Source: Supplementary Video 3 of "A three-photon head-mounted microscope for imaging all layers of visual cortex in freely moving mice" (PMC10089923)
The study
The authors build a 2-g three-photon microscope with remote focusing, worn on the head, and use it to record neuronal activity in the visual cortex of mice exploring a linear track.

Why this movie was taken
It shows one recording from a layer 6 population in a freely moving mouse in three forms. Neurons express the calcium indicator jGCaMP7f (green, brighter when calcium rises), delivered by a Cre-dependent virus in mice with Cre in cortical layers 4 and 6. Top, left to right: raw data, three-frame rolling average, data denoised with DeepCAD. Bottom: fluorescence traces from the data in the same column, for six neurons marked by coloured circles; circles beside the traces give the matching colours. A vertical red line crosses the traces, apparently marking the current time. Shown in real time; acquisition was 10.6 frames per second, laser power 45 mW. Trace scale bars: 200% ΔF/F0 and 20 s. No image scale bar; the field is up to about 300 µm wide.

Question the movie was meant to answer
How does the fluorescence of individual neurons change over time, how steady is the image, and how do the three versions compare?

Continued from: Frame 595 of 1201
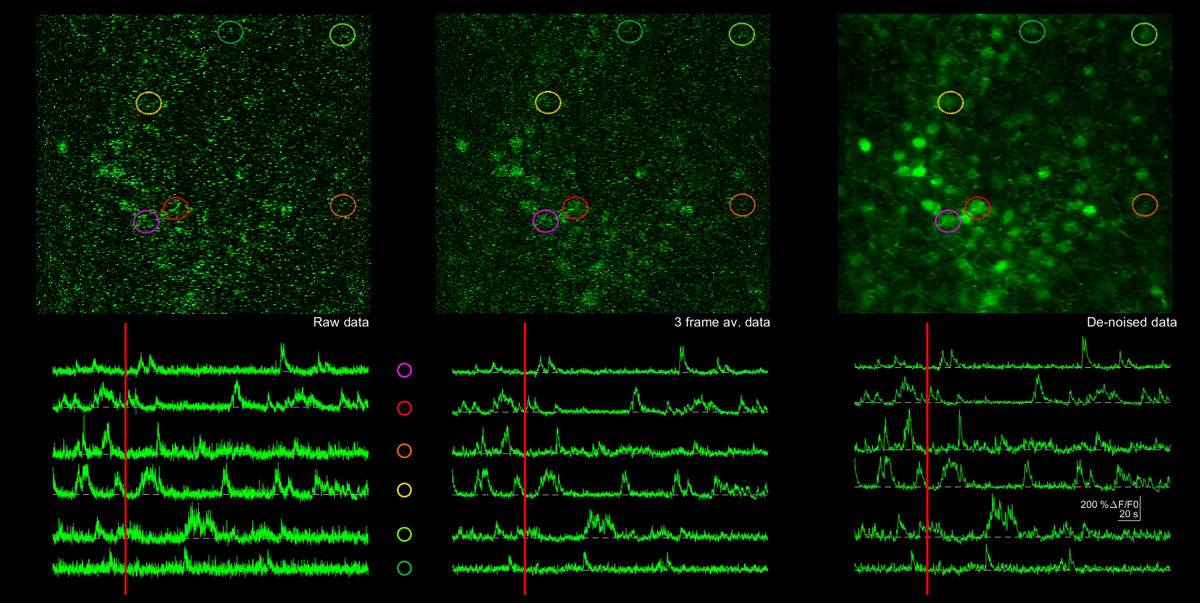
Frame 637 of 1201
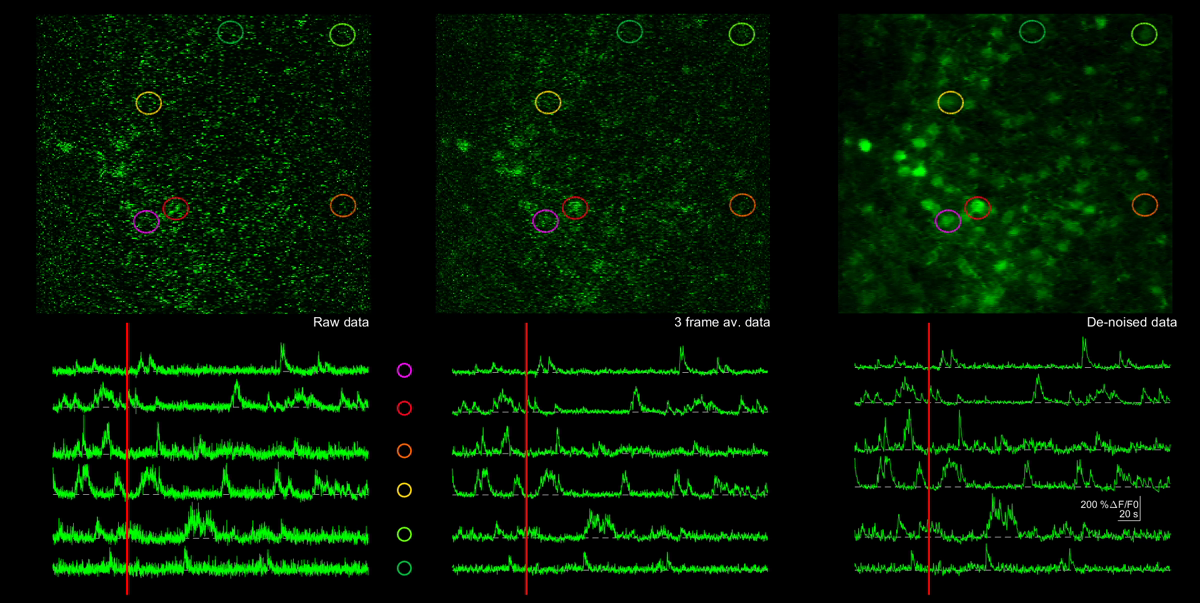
The second-trace neuron now begins the calcium transient its trace has been approaching. Its soma brightens early and stays bright, emerging in the averaged data and by the end in the raw data, as the cursor reaches the rise of a narrow peak. Renewed spiking is probably adding calcium on top of its high resting fluorescence.

The cell that had just peaked between the second- and third-trace neurons fades steadily and is only moderate by the end, as expected when a burst ends and calcium is cleared. The soma directly beside the third-trace neuron stays faint. Another soma farther beyond the second-trace cell also declines late, and the fourth-trace neuron remains dim. Diffuse signal drops by about a tenth over the same period, so some of this fading may be shared rather than cellular.

Near the touching pair, a small soma brightens at the end, while the pair and the intense cell on the far side of the cluster remain bright. With the second-trace neuron rising too, these opposite changes favour separate firing over a common focus change, although a local shift in drive toward this cluster is possible.

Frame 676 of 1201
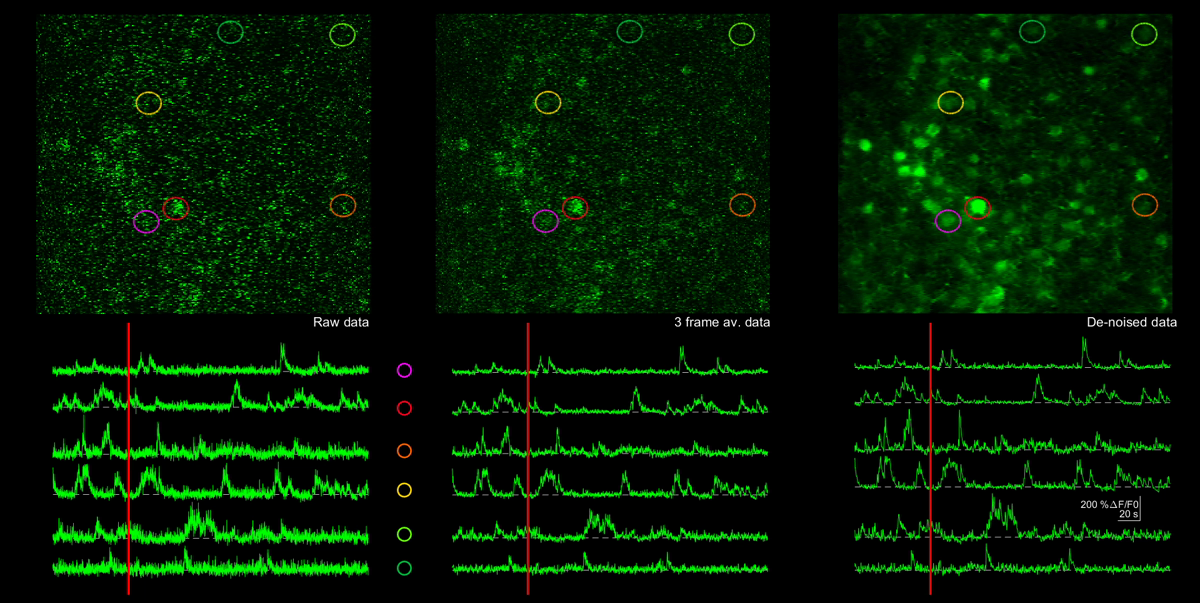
The second-trace neuron is still loading calcium, so its renewed spiking has not yet been overtaken by clearance. Its soma grows brighter midway through little more than a second of cursor travel and stays near saturation, clear in the averaged and raw data, as the cursor approaches its narrow trace peak.

The unmarked cell beside the third-trace neuron, faint for the last few seconds, brightens past midway and holds, suggesting a new burst; the third-trace neuron stays dim, a further dissociation of the pair. An unmarked soma beside the fourth-trace neuron builds up and is brightest at the end, and another near the touching pair appears only then, while the fourth-trace cell itself remains dim. The intense cell on the far side of the cluster weakens somewhat, probably as its firing slows.

These staggered changes in cells holding position again fit separate spiking histories, though overlapping inputs could still recruit several of them.

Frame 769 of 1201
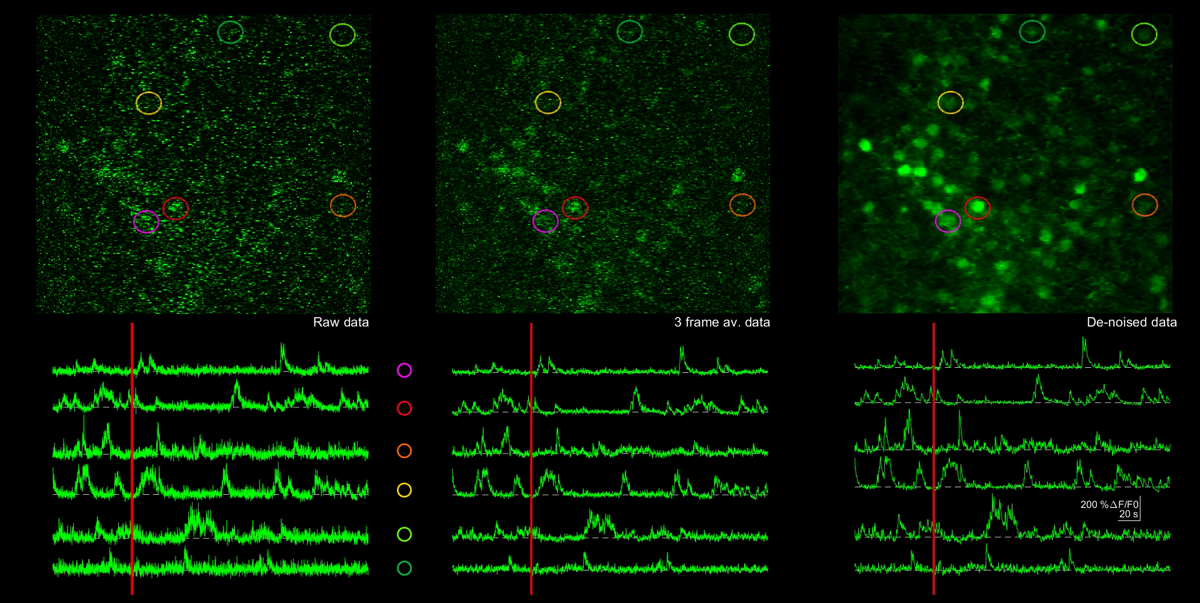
The cell beside the third-trace neuron enters its strongest burst of this stretch as the second-trace neuron clears calcium. The former holds at first, then climbs through the middle of roughly three seconds of cursor travel and stays bright, visible even in the raw data. That plateau suggests repeated spiking, with calcium entry matching or exceeding clearance. The third-trace neuron lifts only slightly and remains dim, so any drive the two share is weak.

The second-trace soma holds its peak for about a third of the interval, then loses prominence in the raw and averaged data. It remains bright when denoised, consistent with its high resting fluorescence and a saturated display.

The intense cell on the far side of the cluster also dips, then recovers and holds, so the slowing of its firing inferred earlier was only temporary. A soma between the touching pair and the fourth-trace neuron flares early and fades, probably a short burst, while the pair stays bright. The fifth-trace neuron continues its low plateau, and the fourth is still dim. Somata hold position, so these opposing changes fit cell-specific firing.

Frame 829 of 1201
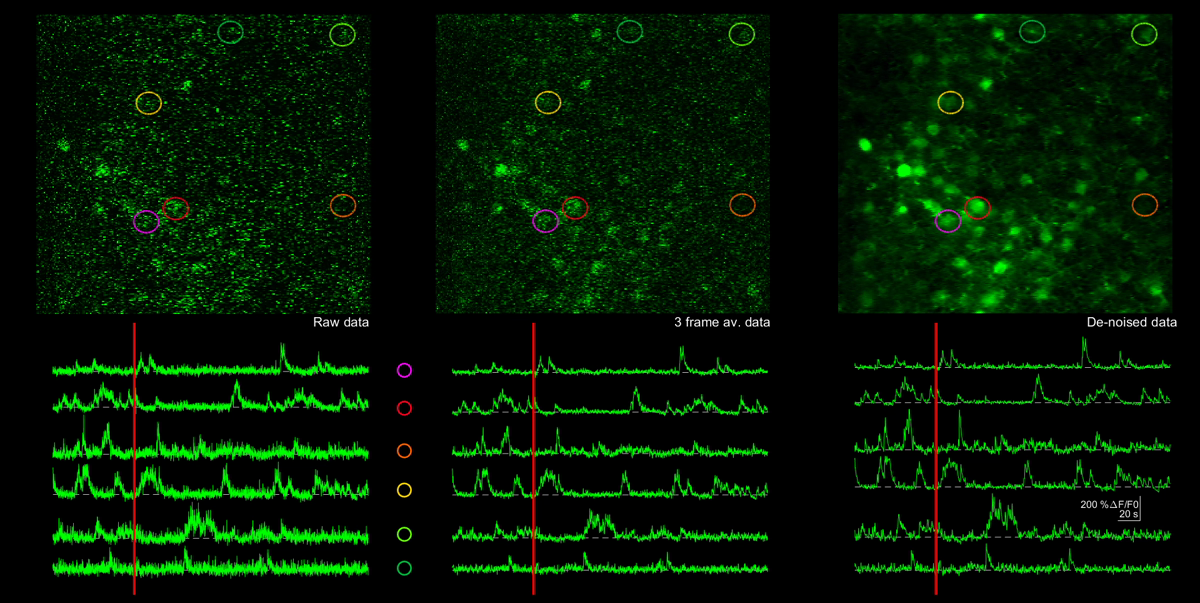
The layer 6 neurons seem to be both changing their calcium and shifting slightly in depth. The cell beside the third-trace neuron stays intense for nearly half of the roughly two seconds of cursor travel, then loses about half its brightness over the last second and is faint by the end, its edge jagged on the way down. That speed alone is compatible with calcium clearance once firing stops, since jGCaMP7f half-decay was about 0.28 s in fly visual neurons (PMC10060165).

Other cells make a depth shift more likely. One of the touching pair brightens and enlarges while its partner dims, and several somata beyond the second-trace cell become sharper and brighter together. This set of gains and losses resembles the exchange about 21 s earlier more closely than other widely separated moments resemble each other, as expected if the tissue moved the same way twice. Real bursts could still produce some of the rises, and repeated co-activation of the same cells would also repeat the pattern. Steady lateral position cannot exclude axial movement.

The second-trace soma dims at the end as its trace falls. The fourth-trace neuron is still dim.

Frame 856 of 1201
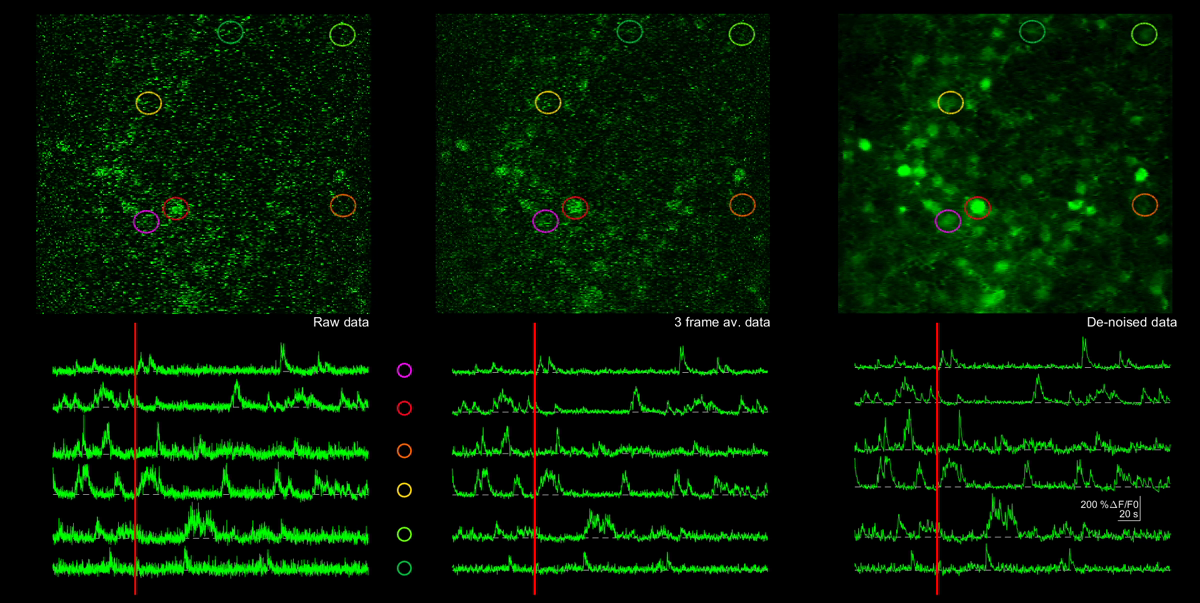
The depth shift inferred in the last note seems to be partly reversing, with fresh spiking probably superimposed. The cell beside the third-trace neuron returns in about 0.4 s, near the middle of roughly one second of cursor travel, and stays bright. Its outline is ragged, as it was while it faded. That suggests it stayed calcium-loaded while out of focus, although a new burst would also rise this fast. The scattered somata beyond the second-trace cell, which had sharpened as it disappeared, now fade, as does the brighter member of the touching pair in the raw data. These fades lag the cell's return, so falling calcium may contribute.

The second-trace soma brightens to near saturation as its trace rises to the second of two narrow peaks. Renewed spiking is probable, but the soma had also dimmed during the shift, and a trace measured from the same images cannot separate spiking from better focus. Late in the interval two adjoining somata between the second- and third-trace cells brighten one after the other, probably starting transients. The third- and fourth-trace neurons stay dim.

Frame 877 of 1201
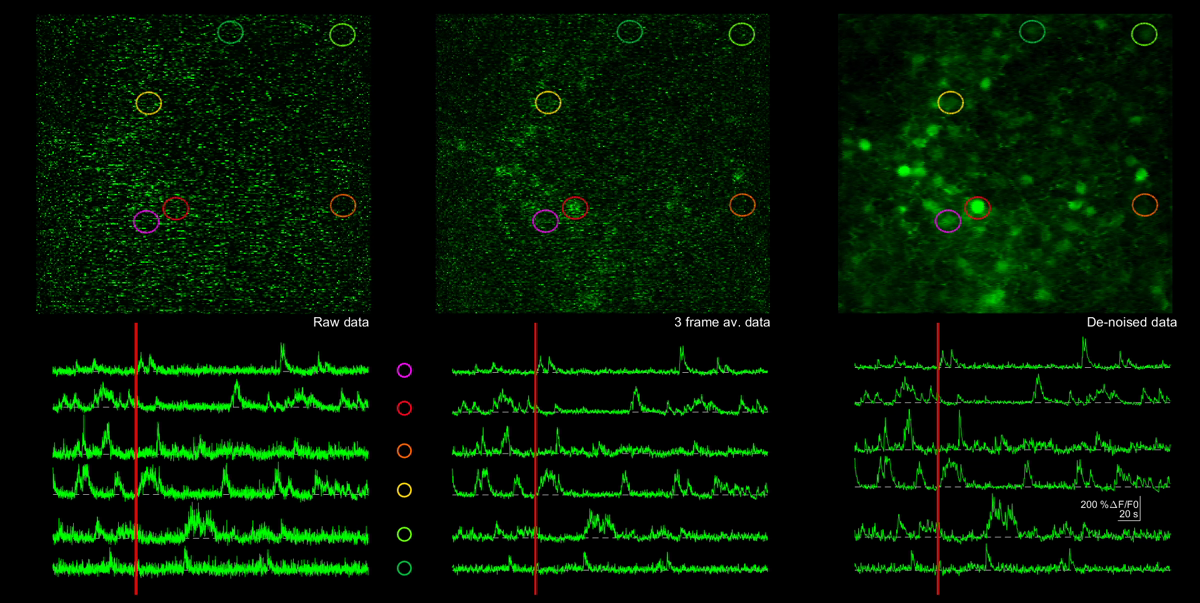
The layer 6 tissue probably jerks at the end: most somata disappear from the raw data in a single displayed image. Cells on the side of the field nearest the fourth- to sixth-trace neurons still match their usual positions there, whereas the rest, including the second-trace soma that was clear just before, are lost. Calcium unbinding from jGCaMP7f could not erase so many cells within about a tenth of a second. Because a laser-scanned image is built up line by line, brief fast motion that strikes during one frame would spoil only part of it, which fits better than synchronized silencing. Denoising still shows the somata, but DeepCAD draws on neighbouring time points, so this is not independent evidence that they stayed in focus.

Before that, the two adjoining somata between the second- and third-trace cells, both bright at the start, weaken over the interval of about 0.7 s. Short bursts followed by clearance are possible, but so brief a rise and fall could also come from a depth shift, making last note's "starting transients" less secure. The cell beside the third-trace neuron fades somewhat. The first- and fourth-trace neurons remain dim, although both traces rise just ahead.

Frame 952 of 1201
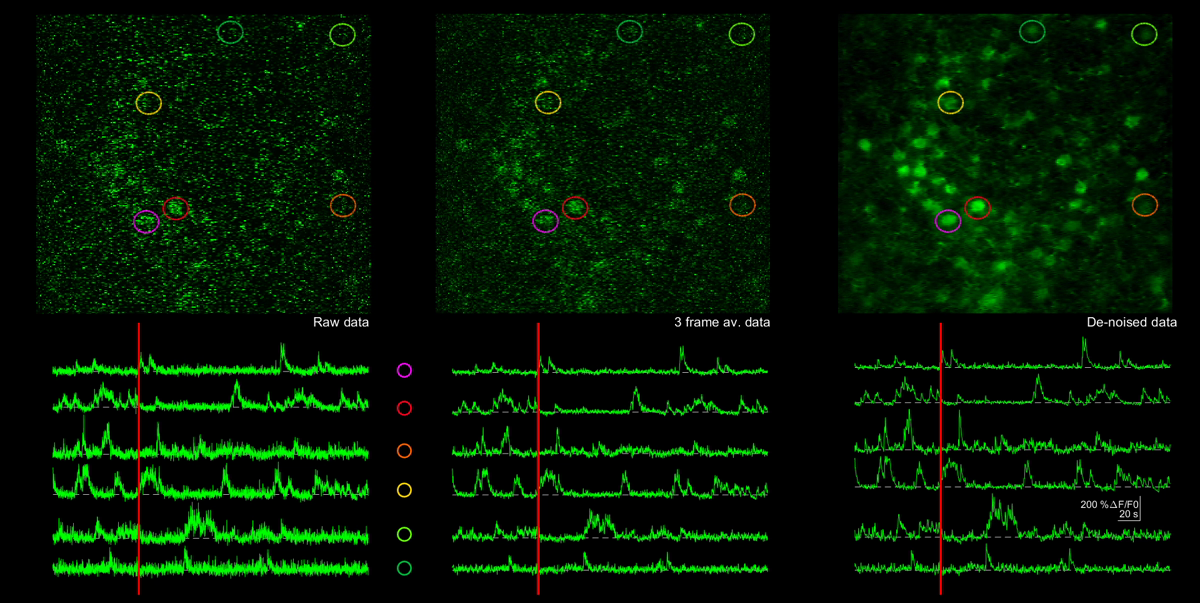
The first-trace neuron starts the calcium transient its trace predicted. Its soma, dim through the first half of the roughly 2.5 seconds of cursor travel, turns on within about half a second, emerges even in the raw data, then eases slightly. That steep onset fits a short burst of spikes, though its trace comes from the same images and cannot by itself exclude an axial shift. The fourth-trace soma becomes faintly brighter at the end, as its trace starts to rise.

Several previously active cells fade. The intense soma on the far side of the cluster, the cell beside the third-trace neuron and the adjoining pair between the second- and third-trace cells all weaken, and the second-trace soma loses some brightness. Calcium clearance is likely, but such a shared decline could include a focus change.

The raw-data somata returned soon after the interval began, supporting brief motion rather than silencing as the cause of their disappearance.

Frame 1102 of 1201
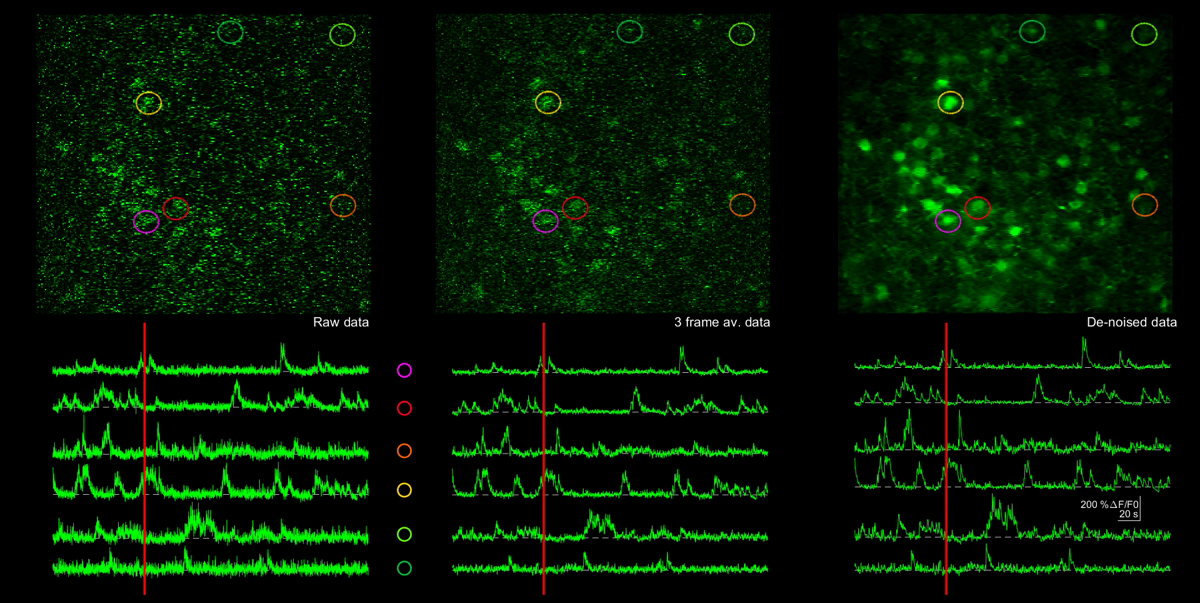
The first-trace neuron completes a larger calcium load and begins clearing it, while the fourth-trace neuron builds a sustained transient. Over about five seconds of cursor travel, the first-trace soma climbs to near saturation within the first half, holds, then fades. The slight easing in the last note was therefore not the end of its burst; firing probably resumed or continued. The fourth-trace soma brightens in steps and remains bright, standing out in the raw data by the end, as its trace climbs. This suggests repeated spiking keeping pace with clearance.

The second-trace soma fades early and settles at moderate brightness as its trace reaches baseline. In the raw data this resting level is about the same as in its previous quiet spell, well above the surrounding tissue, so a high resting fluorescence still fits. An unmarked soma just beyond it builds up by mid-interval and persists, probably from a new burst. A previously dim soma at the edge of the third-trace cell also brightens, while the third-trace neuron itself stays dim. A small focus shift could contribute, but does not readily explain these separate time courses.

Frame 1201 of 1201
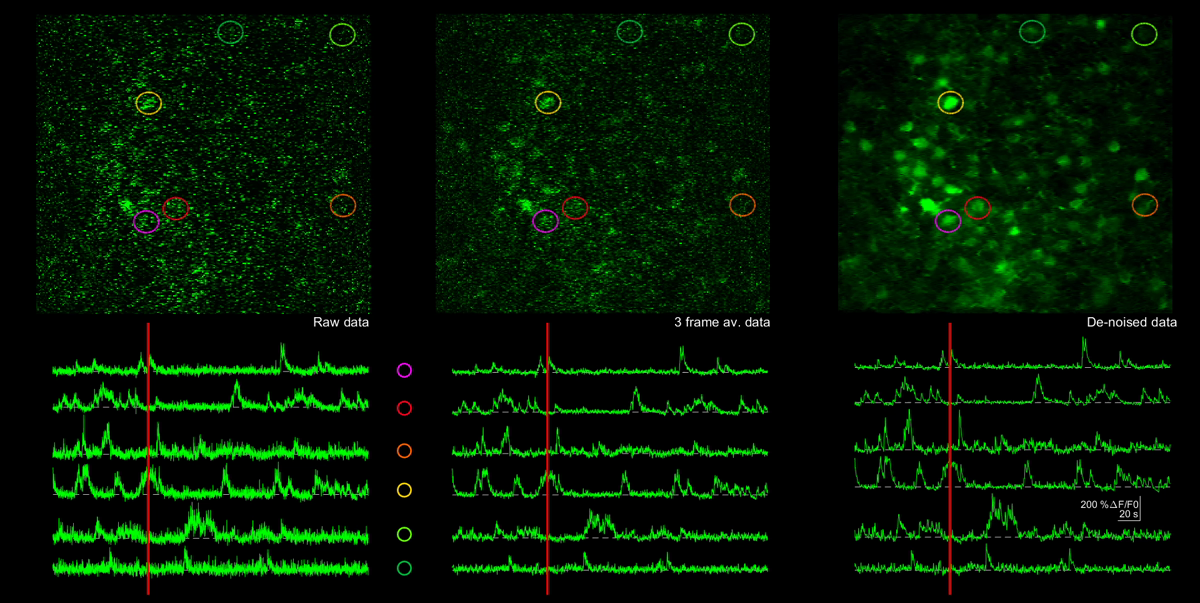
The fourth-trace neuron sustains its calcium load while activity around it turns over. Its soma stays near saturation throughout roughly three seconds of cursor travel, with its trace high, so continued spiking probably replaces the calcium being cleared. The first-trace soma keeps fading, most clearly from mid-interval. The cursor reaches its next transient at the end, but the soma has not clearly brightened yet.

Beside it, the unmarked soma that was intense about 6 to 8 s into the movie brightens again by mid-interval and becomes intense at the end, emerging in the raw data; accumulated calcium followed by a stronger burst would fit. The soma just beyond the second-trace neuron fades, as do several scattered cells, so clearance probably dominates there, though a slight focus shift could contribute. The cell beside the third-trace neuron brightens briefly near the end, and the third-trace cell lifts slightly with it while staying dim. The movie ends with these layer 6 neurons still following staggered time courses; nothing here identifies the visual or motor events driving them.

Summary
Spikes in layer 6 neurons admit calcium, which binds jGCaMP7f; fluorescence rises quickly and falls as calcium is cleared. About 40 s of a roughly 285-s recording plays here (times from frame number and cursor travel). Activity was sparse and kept turning over. The second-trace neuron began active and was near baseline by 10 s. The third-trace neuron carried a transient over the first 6 s, then stayed dim; the sixth peaked briefly near 6 s. The fourth-trace neuron fired in steps around 9–13 s, and the fifth held a low plateau from about 12 to 31 s. The second had a small transient near 14 s and two narrow peaks near 23 and 29 s. The cell beside the third-trace neuron burst repeatedly. Near 7 s and again at 26–28 s it faded and returned while other cells changed the opposite way, and at 29 s most somata dropped out of a single raw image; both probably reflect tissue motion. From 31 s the first-trace neuron loaded and then cleared calcium, while the fourth-trace neuron built a plateau lasting to the end. The intense final soma beside the first-trace neuron is the same cell that was bright at about 6–8 s.

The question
Partly answered. Individual neurons show distinct, staggered transients, from brief bursts to plateaus: frames 1–187 (third trace), 285–541 and 952–1201 (fourth), 370–920 (fifth), 637–769 and 841–900 (second) and 920–1102 (first). Lateral position is steady, with the circles staying on the same cells. Depth is less certain: the gains and losses around frames 200 and 829 form a similar pattern, as a repeated small axial shift would, although repeated co-activation of the same cells could also do so. Frame 877 shows motion lasting about one image. Signal over the whole field also swings by about a tenth within a second, so small shared changes should not be read as spiking. No independent motion readout is shown. All three versions carry the same large transients. Raw images show only the brightest somata; averaging reveals more, and denoising shows many dim cells and gives the cleanest traces. However, denoising still showed somata at frame 877 when the raw data lost most of them, so it can hide motion, and its dim cells lack independent confirmation.

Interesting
First, the cell beside the third-trace neuron burst repeatedly (frames 315–469, 655–800 and near 850) while the third-trace cell stayed dim, with only weak covariation between them. Neighbours may receive different inputs or belong to different projection types. I am fairly confident in the dissociation, not its cause. Retrograde labelling from thalamus and whole-recording correlations, with depth monitored, would test it.

Second, event durations differ. The third and sixth traces have mostly narrow peaks; the fourth forms plateaus, and the fifth has a multi-peaked episode of roughly 27 s still ahead of the cursor at the end. Sustained drive by behavioural state or a persistent visual stimulus is a guess. Supplementary Video 4 shows the same field with running speed, but no overlap in time was found, so traces would have to be aligned to movement from the full recording, with spike recordings.

Third, active bright somata concentrate around the first- and second-trace neurons. This could be shared local drive, but uneven expression, illumination or tissue tilt is equally plausible; confidence is low. Volumetric imaging and post-hoc counts of labelled cells could separate these.

